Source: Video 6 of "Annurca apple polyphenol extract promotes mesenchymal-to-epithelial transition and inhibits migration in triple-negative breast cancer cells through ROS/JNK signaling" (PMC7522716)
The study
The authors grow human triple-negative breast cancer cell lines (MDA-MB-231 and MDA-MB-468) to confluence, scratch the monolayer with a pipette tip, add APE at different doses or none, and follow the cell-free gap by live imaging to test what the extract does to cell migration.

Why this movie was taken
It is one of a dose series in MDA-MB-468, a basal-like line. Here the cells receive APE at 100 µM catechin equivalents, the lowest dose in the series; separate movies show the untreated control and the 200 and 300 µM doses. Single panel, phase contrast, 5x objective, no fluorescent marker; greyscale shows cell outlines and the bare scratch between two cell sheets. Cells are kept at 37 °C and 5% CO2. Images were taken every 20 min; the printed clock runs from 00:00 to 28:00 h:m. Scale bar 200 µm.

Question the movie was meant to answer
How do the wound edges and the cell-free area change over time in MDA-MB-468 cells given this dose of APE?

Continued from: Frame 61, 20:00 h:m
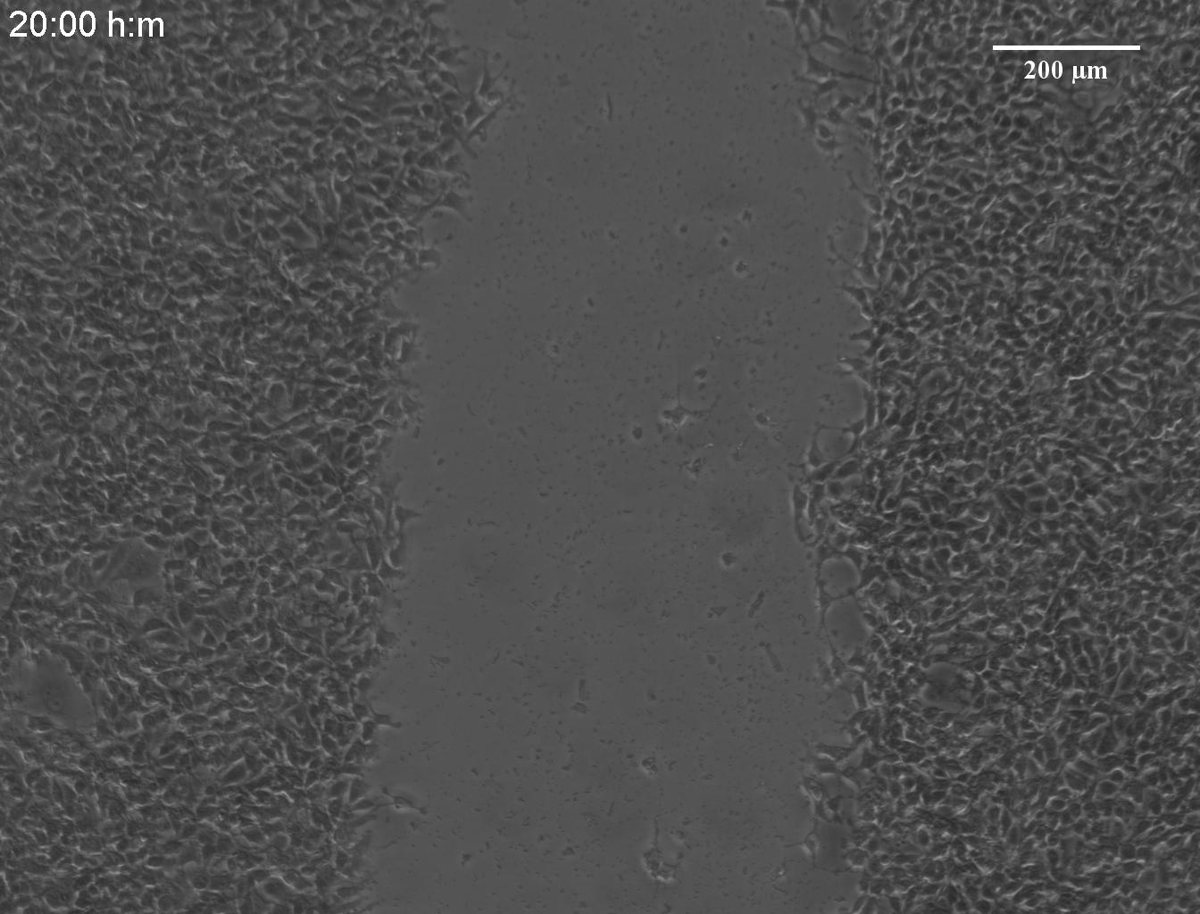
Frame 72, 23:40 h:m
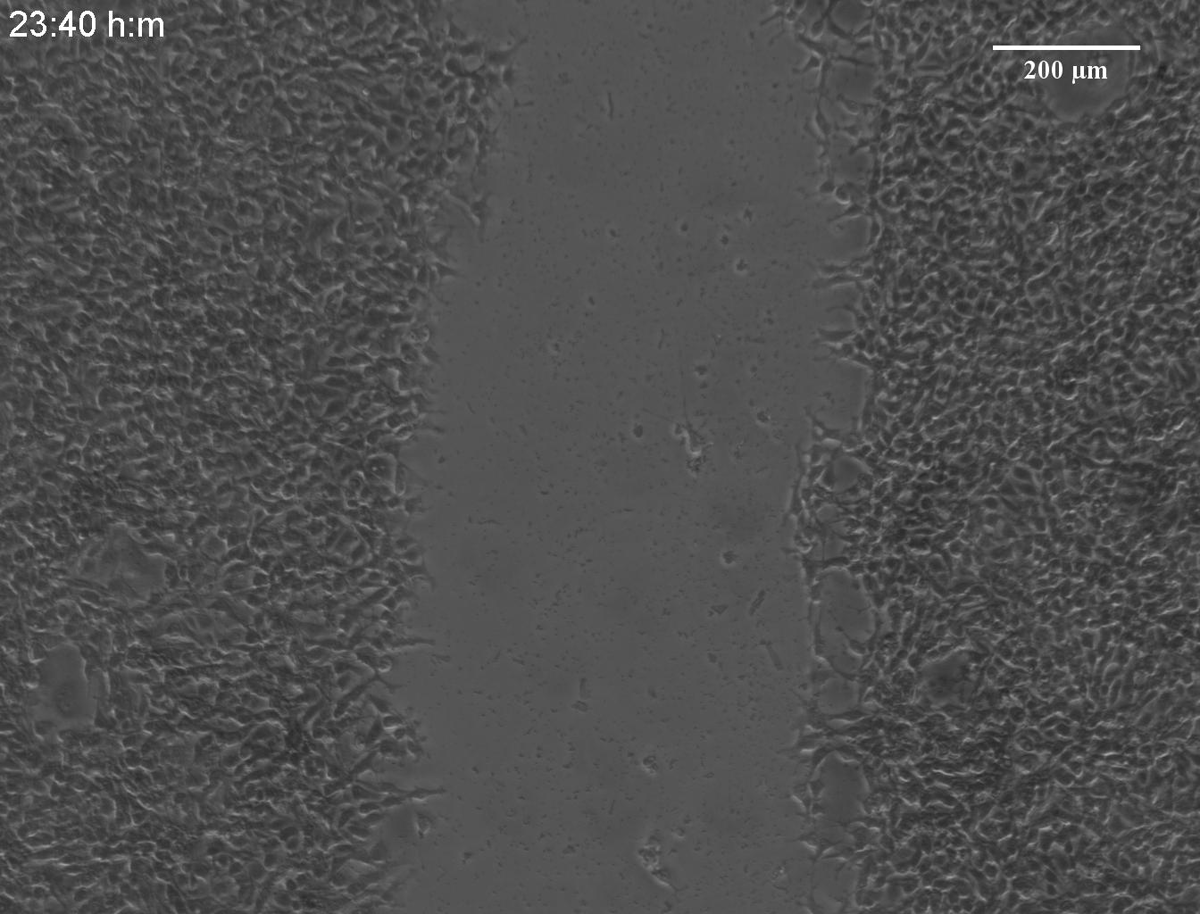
The two sheets now advance in different ways. The giant-cell sheet moves as a fairly even front, with most stretches gaining about 15–30 µm in 3 h 40 min and up to about 50 µm low on the margin, while its bulge gains little. The opposite sheet's outer rim hardly moves except where cells extend spikes and fill recesses, gaining up to about 40–70 µm.

Behind that rim, the strand between the two smooth areas gives way, and they merge by about 21:20 into one oval roughly 150 µm long, framed by stretched cells; similar areas persist along the margin. Such merging is what cell-free windows bridged by border cells should do, though flat cell parts inside remain possible. Junctional tension along these bridges probably keeps the windows open. The dense rows behind do not close them, but by 23:40 a slender cell has begun to reach across the oval. This rim's position overstates the area covered.

The gap is about 400 µm at the bulge and 450–600 µm elsewhere. The loose cell crawls roughly 40 µm further. Migration persists at this APE dose, without widespread cell loss.

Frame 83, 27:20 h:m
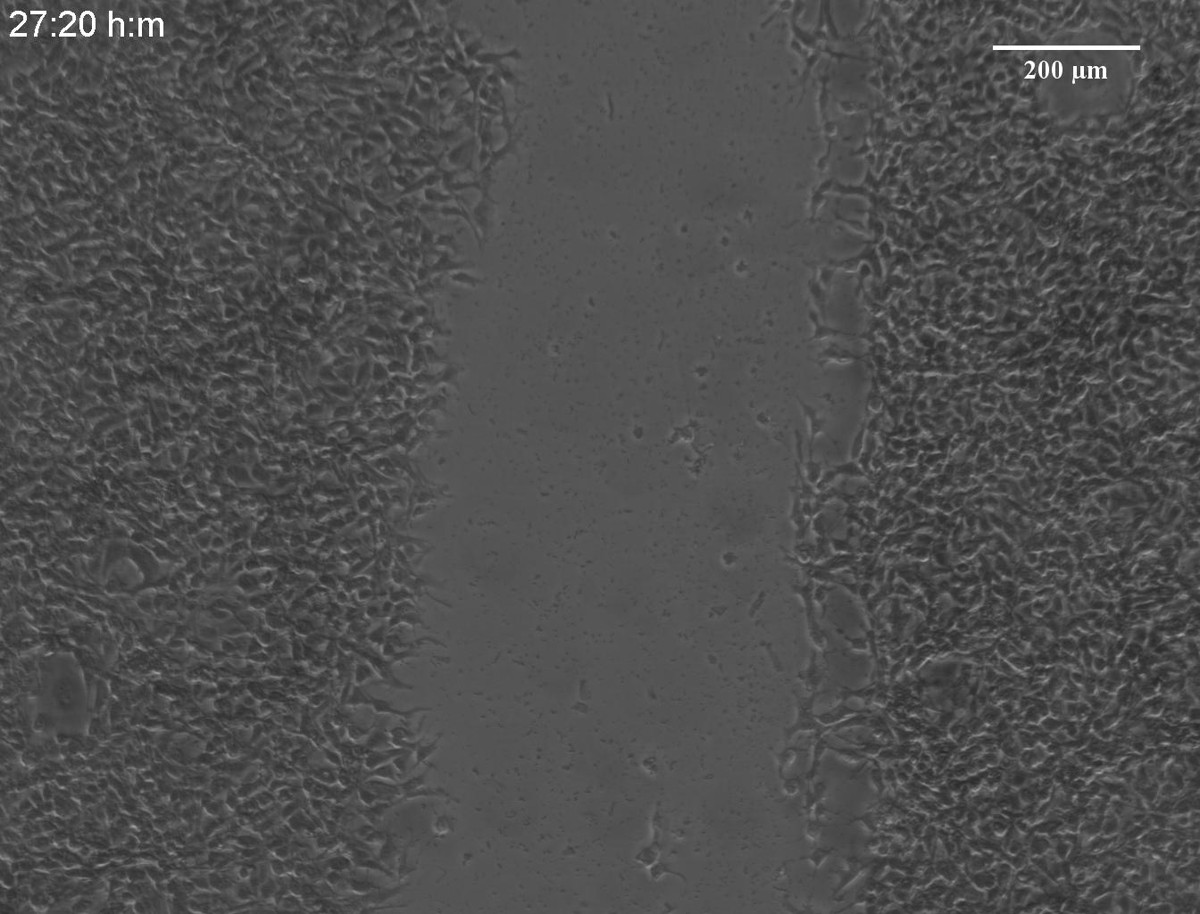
The two sheets stay motile to near the end of recording, but closure is slowing and remains unequal. The giant-cell sheet gains only about 5–25 µm in 3 h 40 min along most of its border, with spiky cells leading and one low stretch gaining up to about 40 µm. The opposite rim gains up to roughly 30 µm in a few places and almost nothing elsewhere. The gap is still about 390–420 µm at the bulge and 450–550 µm over most of the rest.

On that opposite margin, spikes that flanked an open recess become linked by slender cells running along the border, enclosing a new smooth area. This supports bridging as the source of these windows. The large oval keeps nearly its full length while a slender cell strings across it, and the dense rows behind hardly advance, so bridging outpaces filling; thin lamellae inside cannot be excluded.

Within one giant cell's broad outline, a bright-edged dome appears by about 25:00 while a flat, darker area persists around it. The cell body may be thickening and contracting, or overlapping cells may be shifting over one another; wholesale rounding is not seen.

At this APE dose migration continues without widespread cell loss, leaving the wound open; whether APE slowed it requires the control.

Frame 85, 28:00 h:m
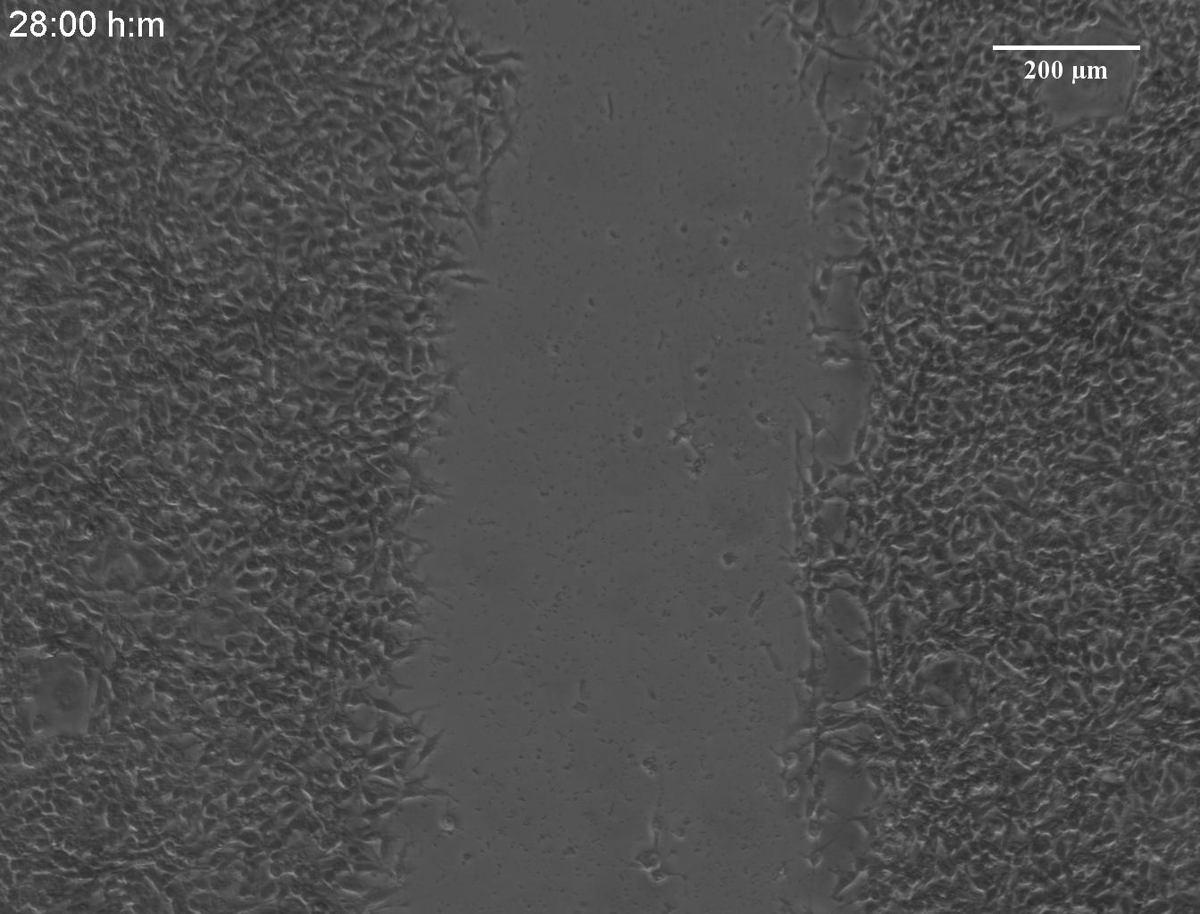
Over the last 40 min both sheets keep remodelling but hardly advance. Border cells of the giant-cell sheet extend and reposition spikes without carrying most of that margin measurably forward, so protrusion is not yet becoming bulk movement. On the opposite margin the smooth windows and the dense rows behind them stay in place, while some slender strands spanning the upper windows change shape. Those bridges are therefore live, probably tension-bearing links, and the windows remain unfilled.

The dome within the giant cell loses its sharp bright edge and fades into the flat outline around it. That favours a reversible contraction or changing pressure from neighbours over cell death.

Over 28 h the gap has roughly halved, from about 920 µm to about 480 µm on average and 380–420 µm at the bulge, near 15–20 µm/h for both edges combined. Some division may contribute. Collective migration thus persists without widespread cell loss at this APE dose, but closure is incomplete. The untreated movie of the same line closes about 70% of its gap in the same time, at about 21–23 µm/h. Partial slowing by APE is therefore plausible, but single fields cannot establish it.

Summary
MDA-MB-468 cells close a scratch mainly as cohesive sheets: border cells probably pull on bare substrate while junctions tether them to the rows behind. For about the first hour the sheets rearranged almost without advancing, and one margin briefly pulled back. By 02:00 both had begun to move, and from about 05:20 to 12:40 they advanced as continuous fronts, filling concave stretches. Two cells nevertheless broke free of one margin between about 10:40 and 12:20; a stretched, tethered border cell reached them by 14:40. By 16:20 a branched cell, probably a leader, tipped one cluster, and advance shifted between protruding fronts and their neighbours.

From about 19:00 the sheets diverged. The giant-cell sheet kept moving as a dense front. On the opposite side, slender cells bridged between protrusions and enclosed smooth windows, most likely bare substrate, while the packed rows behind ended only about 0–40 µm past their 12:40 position. By 28:00 closure had slowed, but border cells were still remodelling. Phase contrast shows neither forces nor junction proteins, so the mechanics are inferred.

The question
At 100 µM catechin equivalents, both edges advance and the cell-free area shrinks continuously but incompletely. The average gap falls from about 920 µm (00:00) to 835 (05:20), 685 (12:40), 500 (23:40) and 480 (28:00), with about 380–420 at the bulge at the end. Closure is thus 45–50% by the outer rims, and less if the windows count as open. The rate is about 15–20 µm/h for both edges together until 20:00, then drops to roughly 6 µm/h. In the paper's untreated movie of this line the gap closes about 70%, at 21–23 µm/h, and already moves in the first hour, so these cells look slower than the control. The control also slows late, so late slowing is not specific to APE. In the companion movies closure is about 40% at 200 µM but 55–65% at 300 µM, so single fields do not show an orderly dose response. Partial slowing at 100 µM is therefore plausible, not established; migration clearly is not blocked, and division or inflow of cells from beyond the field may contribute.

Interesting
1. Bridged windows (20:00, 23:40, 28:00): slender cells link protrusions while the dense rows behind stall. Similar windows appear late in the untreated movie and at 200 µM, so APE is not needed for them. Tension along the bridges may hold the windows open, or weak adhesion or altered substrate may prevent filling; in another epithelium, contractile actomyosin tension can carry cells across non-adherent gaps [PMC4309897]. Bridging is fairly certain; bare substrate inside is probable. Membrane and actin labelling would separate holes from thin lamellae, and severing bridges by laser would test tension.

2. Tighter packing: cells look slightly more crowded by 23:40–28:00 than at 05:20, by roughly a tenth on a texture-based count, although the sheets had expanded. The untreated movie shows a similar trend. Proliferation, inflow from outside the field, or piling up behind a stalled border could explain it. Confidence is moderate, since focus alters apparent outlines. In MDA-MB-231 cells 100 µM APE raised the G2/M fraction only modestly at 24 h [PMC6736874]; nuclear tracking, EdU labelling and a division block would test this here.

3. Giant-cell plasticity: giant cells narrow, broaden and become disc-shaped (02:00, 05:20, 12:40), and a bright-edged dome forms and fades within one of them (25:00–28:00). The shape changes are clear; whether neighbours squeeze them, overlap them or they contract themselves is unknown. DNA labelling would test polyploidy, and myosin inhibition or local laser ablation would help separate the forces.

